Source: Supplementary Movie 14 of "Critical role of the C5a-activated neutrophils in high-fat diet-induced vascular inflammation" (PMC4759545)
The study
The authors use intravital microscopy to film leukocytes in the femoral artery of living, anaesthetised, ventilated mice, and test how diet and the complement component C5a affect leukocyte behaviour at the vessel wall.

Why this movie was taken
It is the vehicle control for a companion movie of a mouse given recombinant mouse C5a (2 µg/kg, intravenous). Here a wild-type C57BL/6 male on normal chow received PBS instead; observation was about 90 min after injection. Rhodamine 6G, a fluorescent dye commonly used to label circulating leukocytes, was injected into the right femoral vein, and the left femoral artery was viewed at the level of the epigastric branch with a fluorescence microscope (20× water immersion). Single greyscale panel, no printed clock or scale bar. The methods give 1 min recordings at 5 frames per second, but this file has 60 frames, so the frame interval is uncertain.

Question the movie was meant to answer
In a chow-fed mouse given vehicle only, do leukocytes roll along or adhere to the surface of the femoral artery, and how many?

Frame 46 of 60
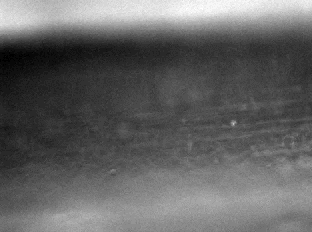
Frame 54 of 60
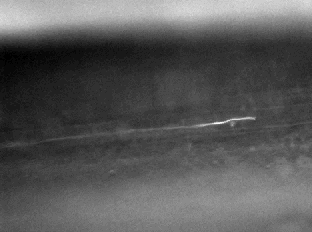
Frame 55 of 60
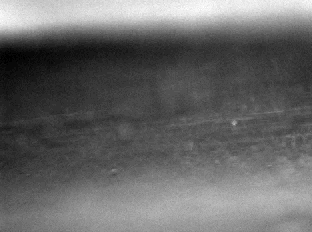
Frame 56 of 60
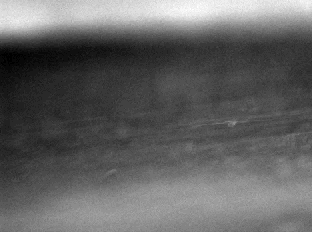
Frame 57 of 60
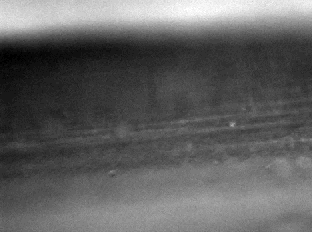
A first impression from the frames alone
The attached body looks far dimmer per exposure than the bodies that pass it. Seen: the frame 53 track is at least ten cell widths long, yet each part of it is brighter than the stationary body. Frame 49's pausing body is also brighter. Established: a stationary body puts its whole exposure on one spot, while a moving body spreads the same light along its path. Inference: the frame 53 body emits roughly tenfold or more as much collected light, unless contrast scaling misleads. The attached body could be a bleached, long-resident leukocyte, a cell below the focal plane or inside the wall, or a platelet or fragment. The same reasoning weakens my platelet reading of the thin streaks: a body as dim as the attached one, smeared over 20-50 widths, should be almost invisible. Visible streaks may therefore be bright leukocytes, several bodies in file, or partly wall fibres.

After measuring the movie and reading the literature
Stuck body glows far less than two passers
In one control mouse artery, the single body that stayed fixed sent the camera at least seven times less light per frame than two bodies that paused or swept by, but other movies do not show that fixed bodies are generally dim, and the cause was not tested.

Does the one body fixed to this artery send out as little light as the first reader thought? Yes, against the two bodies named. Whether attached bodies are dim in general is a different claim, and the other movies do not support it.

The fixed body gives about 1710 grey units per frame, and 2322 in a wide aperture. The frame 49 body gives about 12,000, seven times more. The frame 53 track gives at least eight times more and the bright third of frame 54 about twelve. These ratios hold when the grey scale is bent by powers from 0.5 to 2.2, with no clipping. One track ends where the next begins, so exposures are nearly contiguous and the smear argument stands. Per pixel, though, the frame 53 track only equals the fixed body, and frame 54's tail is dimmer. Frames 48 and 50, probably part-exposures of the frame 49 body, carry only 1.0 and 1.4 times its light.

In the C5a, antagonist-vehicle and four-week high-fat movies, 8 of 13 long-resident detections fall below the short-dwell median, near chance, and none of 13 exceeds the 90th percentile, which chance would give one time in four. Some bodies dwelling 4-7 frames are very bright. With well-exposed frames only, sevenfold gaps nearly vanish in two of the three movies. The chow movie had almost no bodies.

The cause is untested. Bleaching within the movie is slight: flat raw flux, at most about 17% after normalisation; earlier bleaching cannot be seen. The fixed body is wider than the fast one, which fits mild defocus or pulsation and argues weakly against a platelet. No marker, depth series or certain pixel size is available. Ordinary variation in dye, body type and depth is the simplest reading.

Of seven thin streaks, six stand out from their own path; their excess light is 1.0 to 12 times that of the fixed body. So most are brighter than the fixed body or contain several bodies, but the frame 32 streak matches it, and one frame 33 streak is within noise.

The paper counts recruited cells (Figure 3c, vehicle 2.8 per 10^4 µm²); what I read reports no brightness. The nearest paper opened, from the same preparation, makes no such comparison in the passages seen. What remains is one ratio in one movie, and a caution that a dim fixed body need not be an adherent leukocyte.

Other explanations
1. Bleached by long residence: about 10%. Present from frame 1, so earlier exposure is unknown and untestable here. Against: raw flux is flat (rho -0.06, p=0.65). For: gain-normalised flux falls about 17% (2116 to 1751, rho -0.30), far short of sevenfold.
2. Fixed body is a platelet or fragment: about 15%, overlapping with the best explanation. For: low light. Against: wider than the frame 53-54 body. No marker and no certain pixel size.
3. Passing bodies are clumps or leukocyte-platelet aggregates: about 20%, overlapping. For: frame 49 shows two spots and a wide profile. Against: frame 48 end and frame 50 start fit one body moving in two steps; the frame 53-54 track is narrow.
4. Display scaling or compression: under 5%. Ratios hold under power laws without clipping, but strict linearity is not proven: the noise-variance test was uninformative.
5. Thin streaks are wall fibres: rejected for the brightest (frame 44: 16,135 units against a 90th percentile of 835 on the same path). Not rejected for the frame 33 left streak, which is within path noise.

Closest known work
Nearest opened: PMC3098847 (passages), same femoral artery, dye dose, microscope and lens; the passages seen do not compare brightness of adherent and moving bodies. PMC3610295 (passages): rhodamine 6G in mouse brain vessels, with leukocyte-platelet aggregates of 15-25 µm beside single leukocytes; no brightness comparison, different bed. PMC8394465 (passage): adherent means stationary over 30 s under rhodamine 6G; no brightness. PMC7858264: no rhodamine match. Searches on dimness, bleaching and label heterogeneity gave no such comparison. Variable labelling and depth in widefield imaging is established knowledge, not a citation found here. What is left as new is one measured ratio in one movie.

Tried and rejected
'Attached bodies are dim' as a general rule: 8 of 13 long-resident detections below the short-dwell median, not a repeat. My first draft called this a tendency in 3 of 4 movies; withdrawn. Dwell time predicting dimness: correlations small and of both signs. Per-frame autoscaling: small here (gain 0.91-1.08), strong in Movies 13, 16 and 5; with only frames of gain above 0.8, short-dwell bodies over seven times the long-resident median fall to 0.5% in Movie 16 and 0% in Movie 5, but stay 15% in Movie 13, where only two long-resident detections exist. Drift: top of frame stable within 0.2 px. Clipping, power-law display, lost light outside the aperture: rejected. Noise-variance test: uninformative. Pixel size from the figure bar: not used, panels may be crops.

